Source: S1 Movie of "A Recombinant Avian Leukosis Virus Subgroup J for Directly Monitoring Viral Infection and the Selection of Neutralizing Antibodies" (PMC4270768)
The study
The authors insert a CMV-EGFP expression cassette into the 3' untranslated region of avian leukosis virus subgroup J (ALV-J), a chicken retrovirus, to make the virus rHPRS-103EGFP. They test it in cultured DF-1 chicken cells as a tool for following infection and for neutralizing-antibody assays.

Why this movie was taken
To follow infection in living, unfixed cells. DF-1 cells were plated overnight and given rHPRS-103EGFP; imaging began 2 h later. Only the EGFP channel (green) is shown. EGFP is made by cells expressing the viral EGFP gene and is not fused to a viral protein; uninfected cells carry no marker. Single panel, one of five positions filmed, 20× objective, one image every 30 min. The printed clock reads 02:58:16 in the first usable frame and 18:58:17 in the last; whether it counts from infection is not stated. Scale bar 20 µm. Red arrows and text labels were added by the authors.

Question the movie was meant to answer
Where does EGFP signal appear in the culture after the virus is added, and how does it change over time in individual cells?

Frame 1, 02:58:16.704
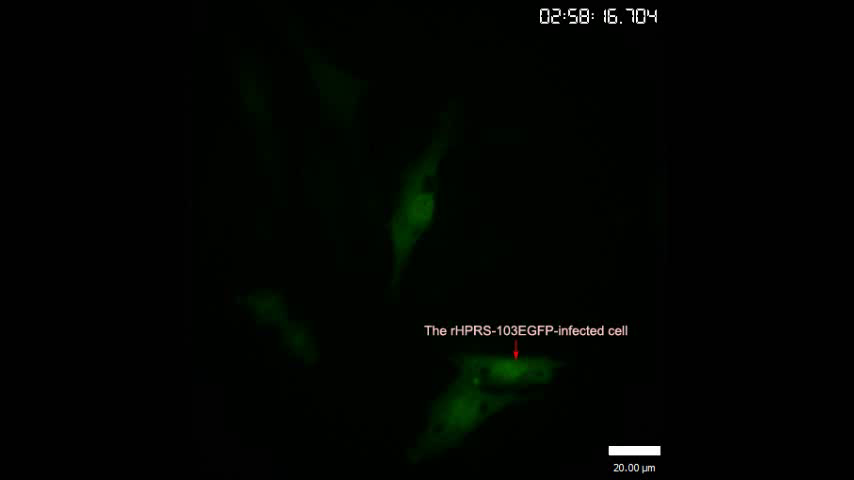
DF-1 cells are immortalized chicken fibroblasts, and rHPRS-103EGFP exploits their normal retroviral susceptibility. From other work, ALV-J Env binds the chicken Na+/H+ exchanger chNHE1, the virus fuses and enters, and its RNA is reverse-transcribed into DNA that integrates as a provirus. The viral LTR then drives viral genes, while the inserted CMV promoter drives EGFP. EGFP therefore reports that a cell is expressing the viral genome's cassette; it does not track virions or show that new ones are budding. The movie asks which cells switch on and how their expression develops.

Already, several cells contain EGFP at different levels: the arrowed cell, its touching neighbour and a separate spindle-shaped cell are clearest, while others are barely detectable. This spread probably reflects differences in when expression began, or in viral dose. The protein fills the cytoplasm and is strongest over the probable nuclei, as expected for small, freely diffusing EGFP in the thicker cell centre; dark round spots are probably vacuoles that exclude it. The cells remain spread and elongated, with no obvious damage. If the clock ran from virus addition, three hours would be early for provirus-driven EGFP, so a later true time, expression from unintegrated DNA, or, in the faintest cells, autofluorescence remain possible. Unlabelled cells are invisible, so the infected fraction is unknown.

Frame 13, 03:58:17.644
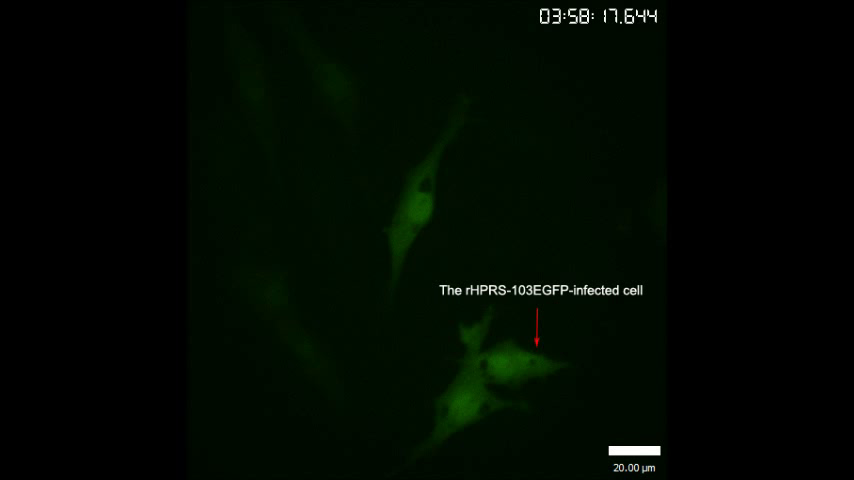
The EGFP-positive cells are still actively remodelling, so expressing the viral cassette has not stopped normal fibroblast behaviour. The arrowed cell's touching neighbour appears to push a process past their contact; it is faint at 03:28 and a distinct arm with a forked, spread tip by 03:58. The arrowed cell meanwhile goes from blunt-ended to tapering away from that contact, although compression blurs its earlier outline. Actin polymerization at the leading edge, gripped by integrin adhesions and balanced by myosin contraction, probably drives these changes. Free EGFP simply fills the new arm, so its signal there does not show virus moving between cells.

Far from the pair, two faint, compact bodies that touched at 02:58 draw apart and flatten, their centres moving from about 18 to 25 µm apart. They could be daughters of a division just before the movie, or two cells that met.

The isolated spindle cell barely changes, and the dark, EGFP-excluding spots persist. The small bright spot at the cell contact is gone by 03:58; it may have been a vesicle or debris, and EGFP cannot identify it. The cells look slightly brighter, but the background rises too, so new EGFP synthesis is not established. No additional cell clearly switches on.

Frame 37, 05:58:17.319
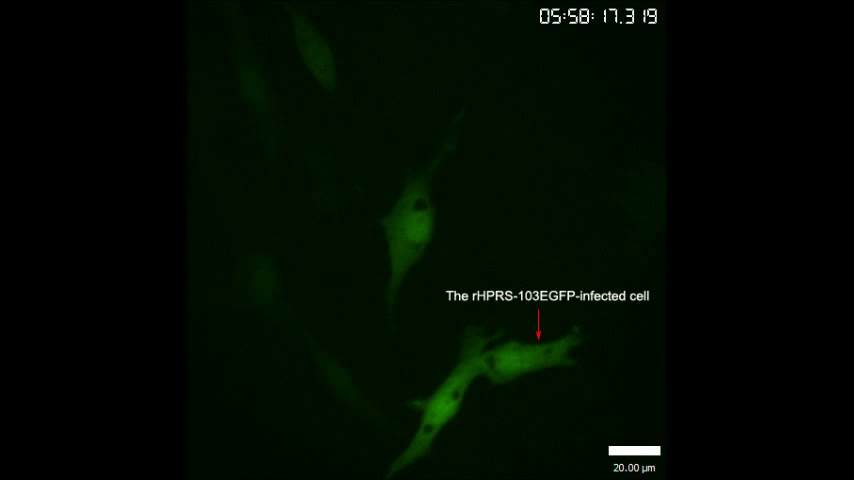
The infected cells are probably accumulating EGFP as transcription and translation from the viral cassette outpace the loss of this long-lived protein. The touching pair and the spindle cell brighten while the dark field around them barely changes; summed over the whole cell area, signal rises by roughly 45% in the pair and a third in the spindle cell, more than a change of shape alone should give. Shape contributes to local brightness: the arrowed cell's neighbour, the brightest, first withdraws its side process and then narrows into a spindle, so a thicker body probably packs more EGFP into the light path.

Motility continues alongside expression. The neighbour's forked arm widens into a thin, dim sheet, probably a lamella, and its vacuole-like spots come to lie at either end of the probable nucleus. The arrowed cell keeps its pointed tip until 05:28, then by 05:58 has elongated and spread a forked end, suggesting new protrusion away from the contact.

The two faint bodies keep separating, to about 50 µm, joined only by a thin strand as one stretches toward the bright pair. Another faint cell becomes compact and distinct by 05:58. Contraction, a focus change or more EGFP could explain this; it is not a clear new infection.

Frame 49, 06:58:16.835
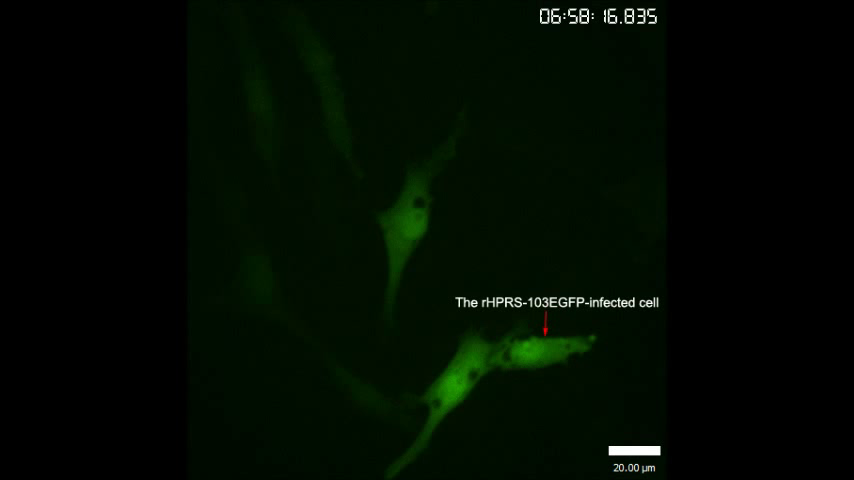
The faint cell that became compact earlier has most likely divided, so the compaction I left open now looks like mitotic rounding rather than a focus change or more EGFP. By 06:28 two small oval bodies lie end to end where there was one; by 06:58 they have given way to a long, dim streak, as expected if daughters flatten and re-adhere, although their boundary is not resolved. Chromosomes are unlabelled and the furrow fell between images, so this is inferred. Both bodies contain EGFP, which cytokinesis would share out; any integrated provirus would also be copied and inherited, spreading infected cells without new entry.

The touching pair is partly separating: their broad contact thins to strands with dark gaps, probably retraction fibres or a thin, perforated margin. The arrowed cell's forked end becomes a fine point, then a blunt, ragged edge, while its centre brightens, probably through thickening as well as EGFP accumulation.

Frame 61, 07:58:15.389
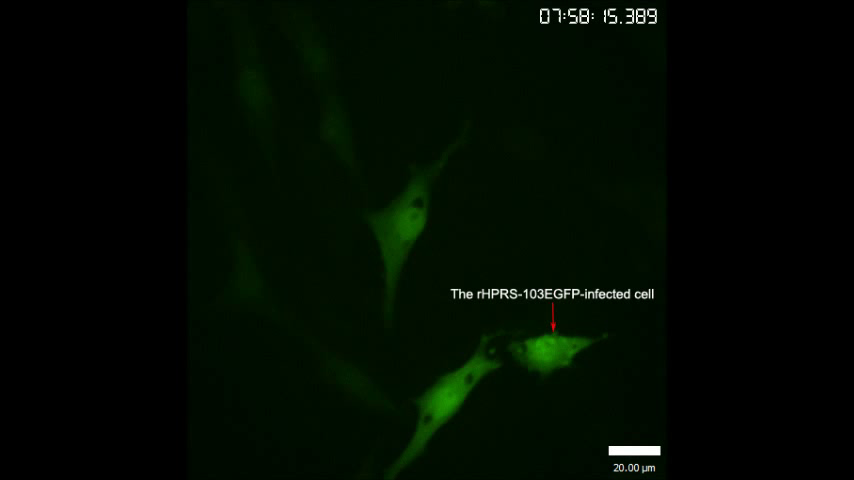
The arrowed cell and its neighbour complete most of their separation, probably because actomyosin contraction pulls each body away faster than their remaining adhesions can hold. Their contact narrows to a short bridge by 07:28. By 07:58 a dark gap lies between the bodies, with only a faint strand arching across, probably a retraction fibre. The neighbour's end is left forked around a dark space, while its body shifts away along its long axis. The arrowed cell shortens into a compact body with small spikes and a tapered tail on the far side. Its brighter centre is at least partly EGFP packed into a thicker cell, so it cannot by itself show faster synthesis. This could be ordinary motility or early mitotic rounding; the tail and ragged edge show rounding is incomplete, and there is no blebbing or fragmentation to suggest death.

The dim streak that probably holds the divided cell now has two thicker centres with a fainter stretch between, which modestly supports two daughters. The isolated spindle cell changes little.

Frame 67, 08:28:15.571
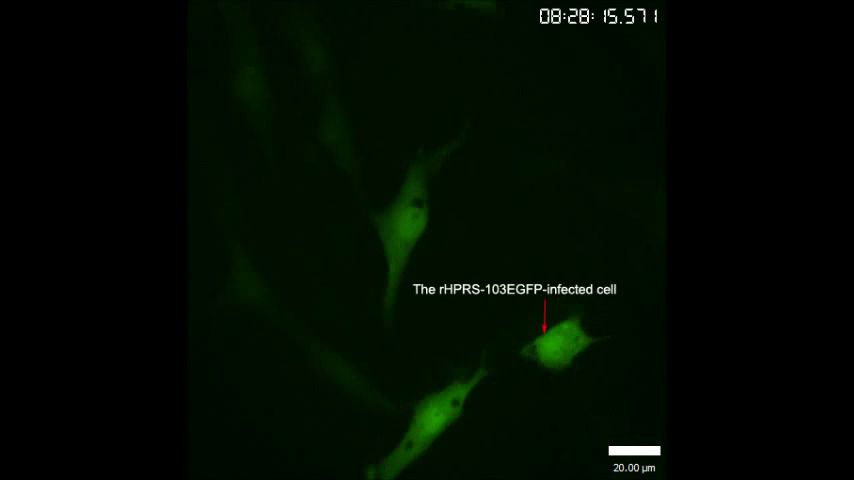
The arrowed cell and its neighbour have now fully let go of each other: the arching strand is no longer visible, and the neighbour's forked end has collapsed into one narrow tail tipped by a faint filament. That tail is now probably the rear of a migrating cell. The probable nucleus and both vacuole-like spots shift together by roughly 10 µm away from the old contact, so the whole body is moving rather than just the edge retracting. Release of the contact probably freed it to advance.

The arrowed cell contracts further into a compact, smoother body, its tapered tail reduced to a thin thread while a short, broad corner projects beside it. Its even brightness fits EGFP concentrated in a thicker cell. Mitotic rounding remains possible, but the new corner and remaining points fit ordinary repolarization equally well.

The isolated spindle cell's upper process thins and dims. EGFP signal strengthens at the field's upper margin, possibly from a cell moving into view, so it is not evidence of new infection.

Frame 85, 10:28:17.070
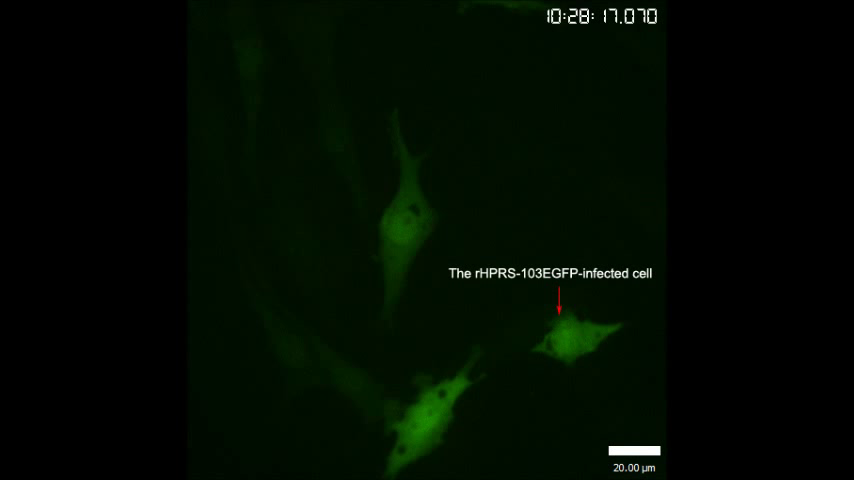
Faint EGFP is emerging in cells that showed almost none before, so more of the culture is probably entering expression. Between the spindle cell and the dim cells flanking it, a broad, blurred cell that was barely above background at 08:28 has roughly doubled by 10:28. A very faint, flat band also crosses the space between the arrowed cell and its former neighbour and is clearest at 10:28. The band could be a thin lamella or a separate weakly expressing cell; for both, spreading into place is an alternative to new expression.

The arrowed cell is respreading without having divided, so its earlier compaction now looks more like a contraction phase of motility than mitosis. At 09:28 it is compact, with bright patches along a rough upper edge, probably thick folds or ruffles full of EGFP. By 09:58 it is longer and dimmer, and by 10:28 it has a tapered arm and several points. EGFP is too stable to be degraded that fast; flattening probably lowers its signal, but the spindle cell dims too, so focus or illumination may contribute. This is not evidence that viral expression is falling.

The neighbour's advance does not persist: its vacuole-like spots move farther from the old contact by 09:28, then partly back. Its supposed rear tail broadens and sends out faint processes, so my assignment of it as a stable rear was premature. The spindle cell withdraws its oblique process, forks by 09:58, then lengthens one branch while the other shrinks, consistent with competition between protrusions.

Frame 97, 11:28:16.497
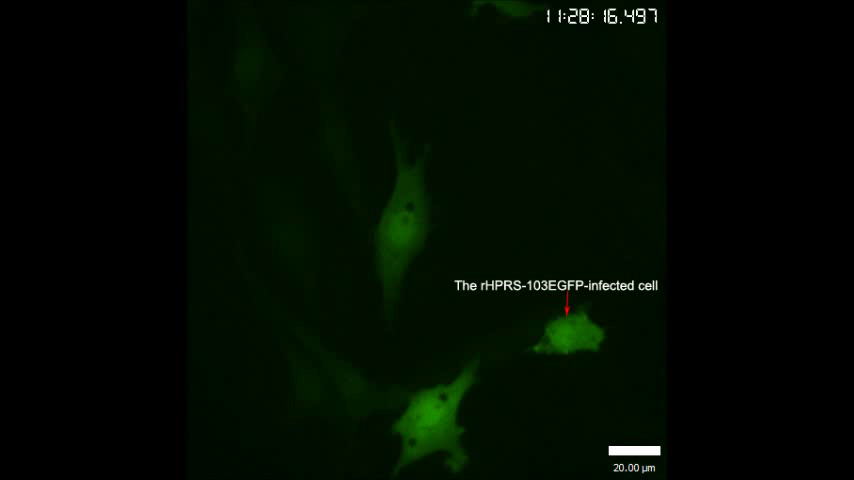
The EGFP-positive cells keep switching between protrusion and contraction without settling on a stable front. The arrowed cell's respreading does not last: its tapered arm shortens by 10:58 and is replaced by a broad, blunt lobe by 11:28, while the opposite tip narrows around a small bright knot. This probably reflects shifting Rac-driven actin assembly and Rho-driven myosin contraction, as known in other fibroblasts. The knot is probably EGFP in a thickened, retracting tip; it cannot be read as virus assembly because EGFP is not attached to virions.

The neighbour changes from a spindle to a multipolar cell. A new process appears by 10:58 on the flank away from the dim cells and lengthens to a lumpy, probably ruffling end, while the arm toward the arrowed cell becomes smoother as its side processes disappear. The spindle cell regrows its shorter branch, so the earlier competition had no lasting winner.

The faint cell beside the spindle cell gains about half as much signal again while a comparable dim cell nearby stays level, which favours accumulating EGFP there over a focus or exposure change. The faint band between the pair also persists and is slightly clearer. More of the cell at the upper margin is visible, supporting entry into view rather than new infection.

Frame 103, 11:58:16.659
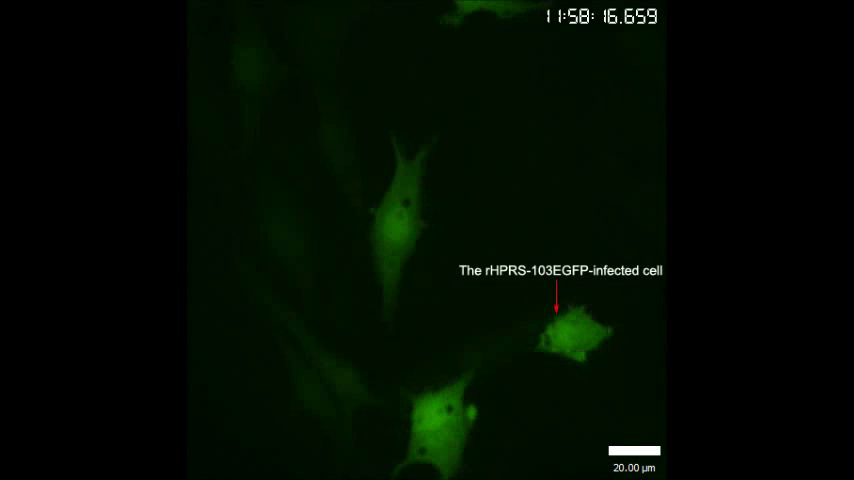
The neighbour consolidates its many processes into a broader body while shifting roughly 5 µm, judged from its two vacuole-like spots moving together away from the dim cells. The side points facing those cells are gone, leaving a straighter edge, and its arm toward the arrowed cell shortens. At the opposite end, a curved margin now arches between two extensions, a shape that in other fibroblasts forms when contractile actin bundles pull between adhesions. The lumpy process no longer stands out, so it did not become a lasting front. A round knob farther up that flank could be a retracted process or a bleb; one bleb would not indicate virus-induced death.

The arrowed cell's blunt lobe sharpens to a point, a new corner extends below it, and its knotted tip broadens around small dark gaps. The spindle cell's longer branch shortens while the other persists, and tiny side spikes appear. The upper-margin cell advances farther into view.

EGFP signal rises by about 10–25% in all three bright cells at once. Such a shared step can come from focus or exposure as well as synthesis. The faint cell beside the spindle cell gains more, about 40%, consistent with early accumulation. The shortened arm leaves more of the faint curved band exposed between the pair; it is now clearly brighter than the empty field on either side.

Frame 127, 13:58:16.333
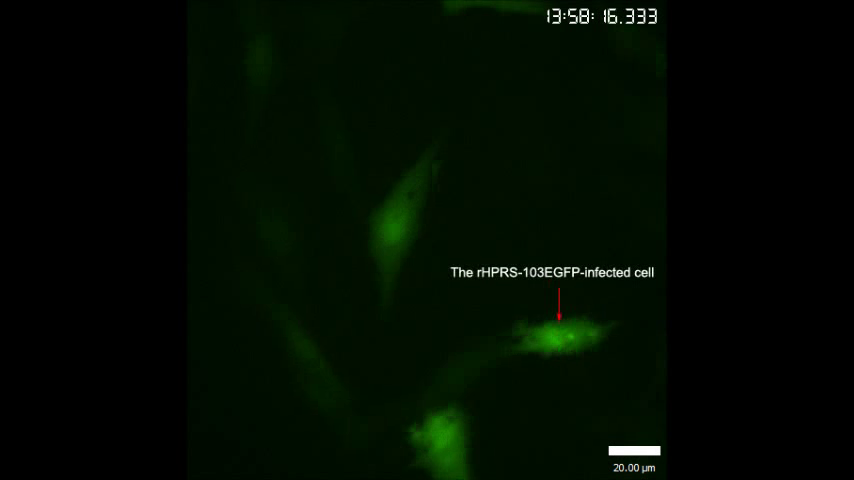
The arrowed cell reworks its margin, then contracts into a narrow, elongated body. It has knobbed tips at both ends at 12:28 and a margin crowded with small projections by 12:58, probably blebs or ruffles from contracting cortex. Bright spots appear at 13:28 and only partly persist. They probably mark folded or thick cytoplasm, though EGFP in vesicles is possible; they are not virus assembly sites. Softer edges across the field suggest focus drift, so neither the shared dimming at 13:28 nor the fading of dark vacuole-like spots shows real loss.

The neighbour's side knob is gone by 12:28, so it was transient. That cell compacts, loses its arched margin and moves partly out of view, later extending ragged points toward the dim cells. The curved, dim band between the pair ends slightly brighter than at 11:58 although the spindle cell ends dimmer, which hints at rising EGFP within it. It could be a thin process or a flat, weakly expressing cell, so it does not establish new infection or renewed contact.

The spindle cell resolves its fork toward one tapered process by 12:58, with only a fine spike left of the other branch, and keeps it, probably a more stable polarity. Another positive cell enters at the far corner by 13:28, so its appearance is not a switch-on.

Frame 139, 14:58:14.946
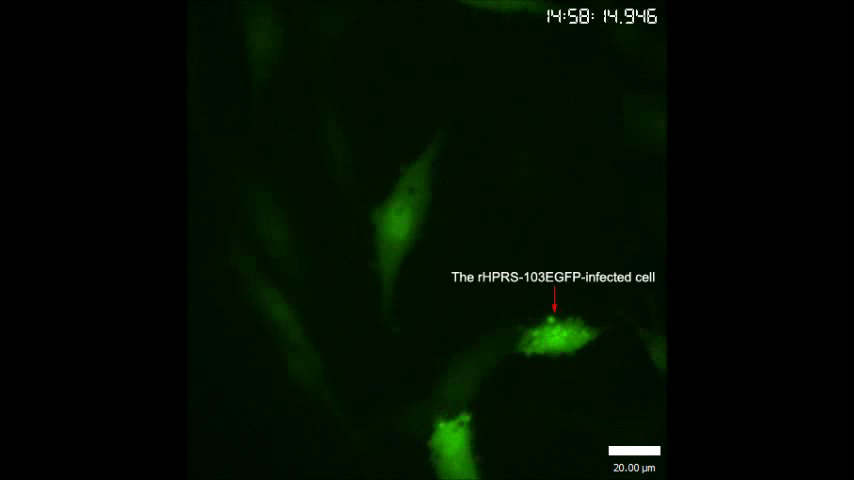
The arrowed cell contracts further, and its cortex is probably blebbing or ruffling. At 14:28 it has a drawn-out tail facing its former neighbour; by 14:58 the tail is gone, leaving a compact body with a knobbly surface and a small round bud. High myosin tension can push cytoplasm, and free EGFP with it, into such bulges. Motility, early mitotic rounding or early death could each begin this way; there is no fragmentation or loss of EGFP to indicate death. Thickness and sharper focus both probably contribute to its brightness.

The neighbour withdraws its ragged points by 14:28, then forms a squared end with bright, probably folded corners around dark spots. The curved band stays broad after the arrowed cell's tail retracts, favouring a separate flat, weakly expressing cell.

The spindle cell keeps its polarity and lengthens its lower process; its dark spots sharpen again, supporting focus drift earlier. An EGFP-positive process enters from the margin beyond the arrowed cell, probably migration rather than new infection.

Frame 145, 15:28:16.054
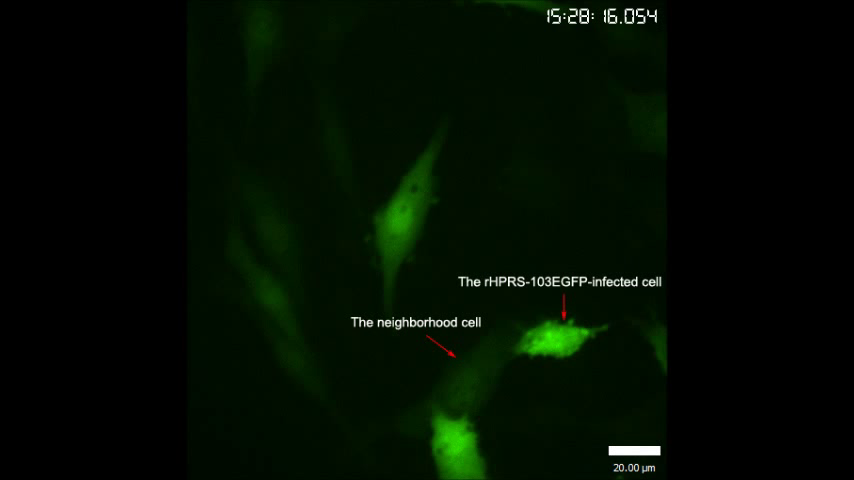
The dim curved band is most likely a separate DF-1 cell expressing the viral cassette weakly, as the authors' new "neighborhood cell" label supports; my earlier "neighbour" is the bright cell below it. Its lower part is brighter and the band broader, with a mottled oval that may be the nuclear region. Other cells gain about a quarter to a third, probably partly from focus or exposure, but the neighborhood cell's total signal across its width rises by about 70%, so EGFP accumulation or spreading probably adds to the shared change. Entry, reverse transcription and usually integration come before provirus-driven expression, so infection would have begun hours earlier. Nothing here shows whether the virus came from the arrowed cell or the inoculum.

A second candidate emerges in the open space between the spindle and arrowed cells: a round, very faint patch, barely detectable before, roughly doubles. It touches no visible bright cell.

The arrowed cell loses its round bud and extends a thin, irregular process away from the dim cell. That reversal favours transient blebbing during motility over death or mitosis. The lower bright cell's folded corners smooth into a concave end. The spindle cell shortens its lower process and gains small side knobs, probably blebs or retracting tips.

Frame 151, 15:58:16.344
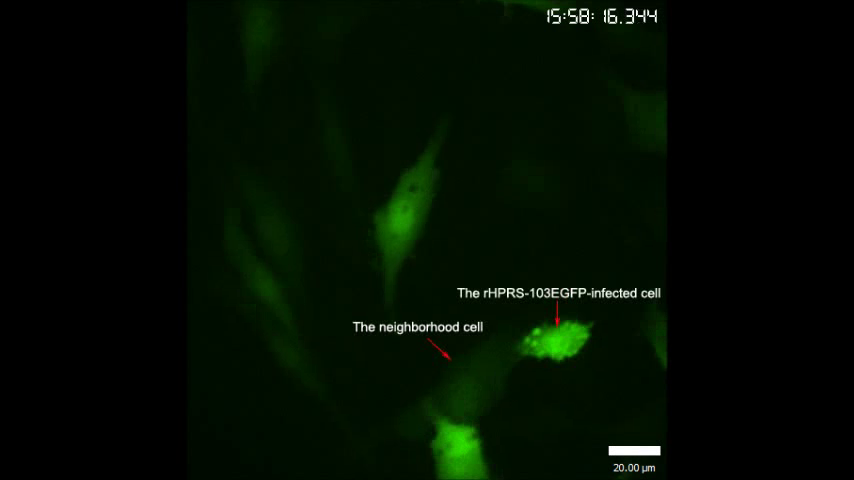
The arrowed cell draws its thin process back to a short point within one 30 min interval, so that extension was a brief probe rather than a new front. The cell contracts again, and a cluster of round, EGFP-filled bodies appears at the end facing the neighborhood cell. These are probably blebs, pushed out where cortical actin detaches under myosin tension; thick folds or EGFP-containing vesicles are also possible. Blebbing's return keeps early death or rounding open, though the body is intact and still bright. The bodies are far too large to be retroviral particles, about 0.1 µm across, so they do not show virus passing to the neighbour.

The neighborhood cell widens from about 18 to 22 µm and looks more even, but its lower half gets no brighter. Its total signal therefore rises only slightly, mostly through area, so this interval shows spreading more than accumulation. The round faint patch between the spindle and arrowed cells does brighten, by roughly half, while the spindle cell holds level; focus or exposure alone should have changed both.

The lower bright cell pulls in its corners and withdraws a few micrometres, leaving a faint fringe, probably thin membrane or retraction fibres. The spindle cell loses most of its side knobs, so they were transient too.

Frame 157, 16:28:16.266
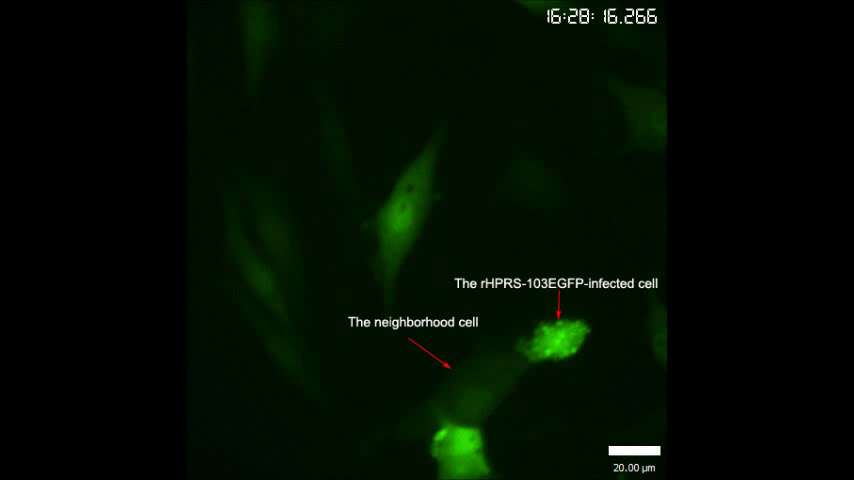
The arrowed cell takes back the cluster of round bodies within 30 min, which favours blebs over fixed vesicles. In other cells, actin reassembles beneath a bleb's membrane and the new cortex draws it in [PMC4632591]. A dim, ragged lobe now occupies that end, probably thin cytoplasm or spreading membrane, while the opposite point blunts and small bright knobs stud the rest of the body. High cortical tension therefore probably persists and shifts around the surface. The cell remains whole and bright, so neither death nor division is established.

The neighborhood cell forms a straighter, better-defined band between the two bright cells, as though stretched or realigned. Its EGFP does not clearly rise, so this interval adds little support for slow accumulation. Overlap or contact with the arrowed cell's lobe cannot show viral transfer. The faint patch between the spindle and arrowed cells gains more total signal although the spindle cell dims, which strengthens the case that it is accumulating EGFP.

The lower bright cell narrows below its shoulders and gains a bright, probably folded rim on one flank, consistent with further contraction. The spindle cell shortens its upper process and sends out thin side spikes, probably filopodia or retraction fibres.

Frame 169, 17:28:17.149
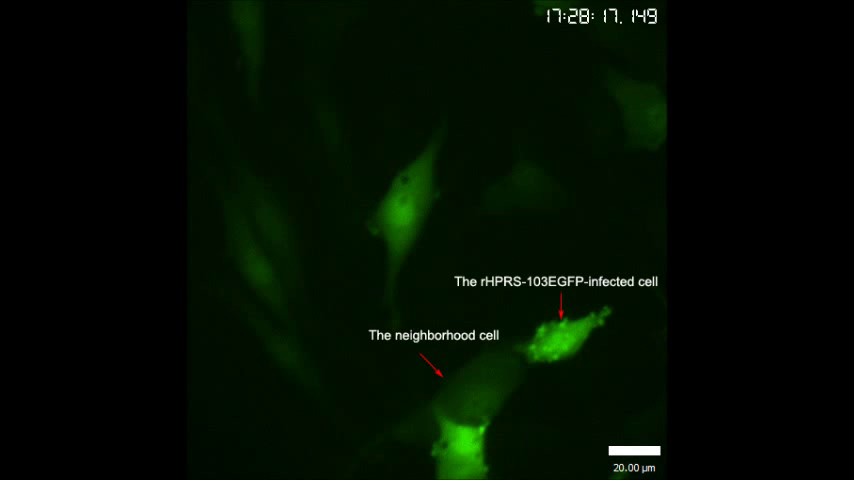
Two weakly positive cells are gaining EGFP, each with different neighbours. The faint patch between the spindle and arrowed cells takes on the outline of a flat, triangular cell, and its total signal nearly doubles in the hour while the spindle cell's rises only about 10%. Totalling the signal makes spreading or sharper focus alone an unlikely explanation. The neighborhood cell brightens by about a quarter, and its boundary with the lower bright cell sharpens; that gain is only modestly larger than in other cells, so it is weaker evidence. The triangular cell touches no visible bright cell, so an EGFP-positive neighbour in contact is not needed for a cell to begin expressing.

The arrowed cell elongates again, sending a process away from the neighborhood cell for the second time in two hours. By 16:58 its facing lobe has shrunk to a small point and the body is lens-shaped; by 17:28 the far end is a tapered arm with a beaded tip. The beads and remaining surface knobs are probably blebs or retracting membrane. This recovery of a polarized shape again favours cycling contraction and protrusion over death or mitosis.

The lower bright cell loses its folded rim by 16:58, then gains small knobs along its shoulders and flanks. The spindle cell draws its lower process into a longer, thinner tail and gains a rounded side knob, probably a bleb.

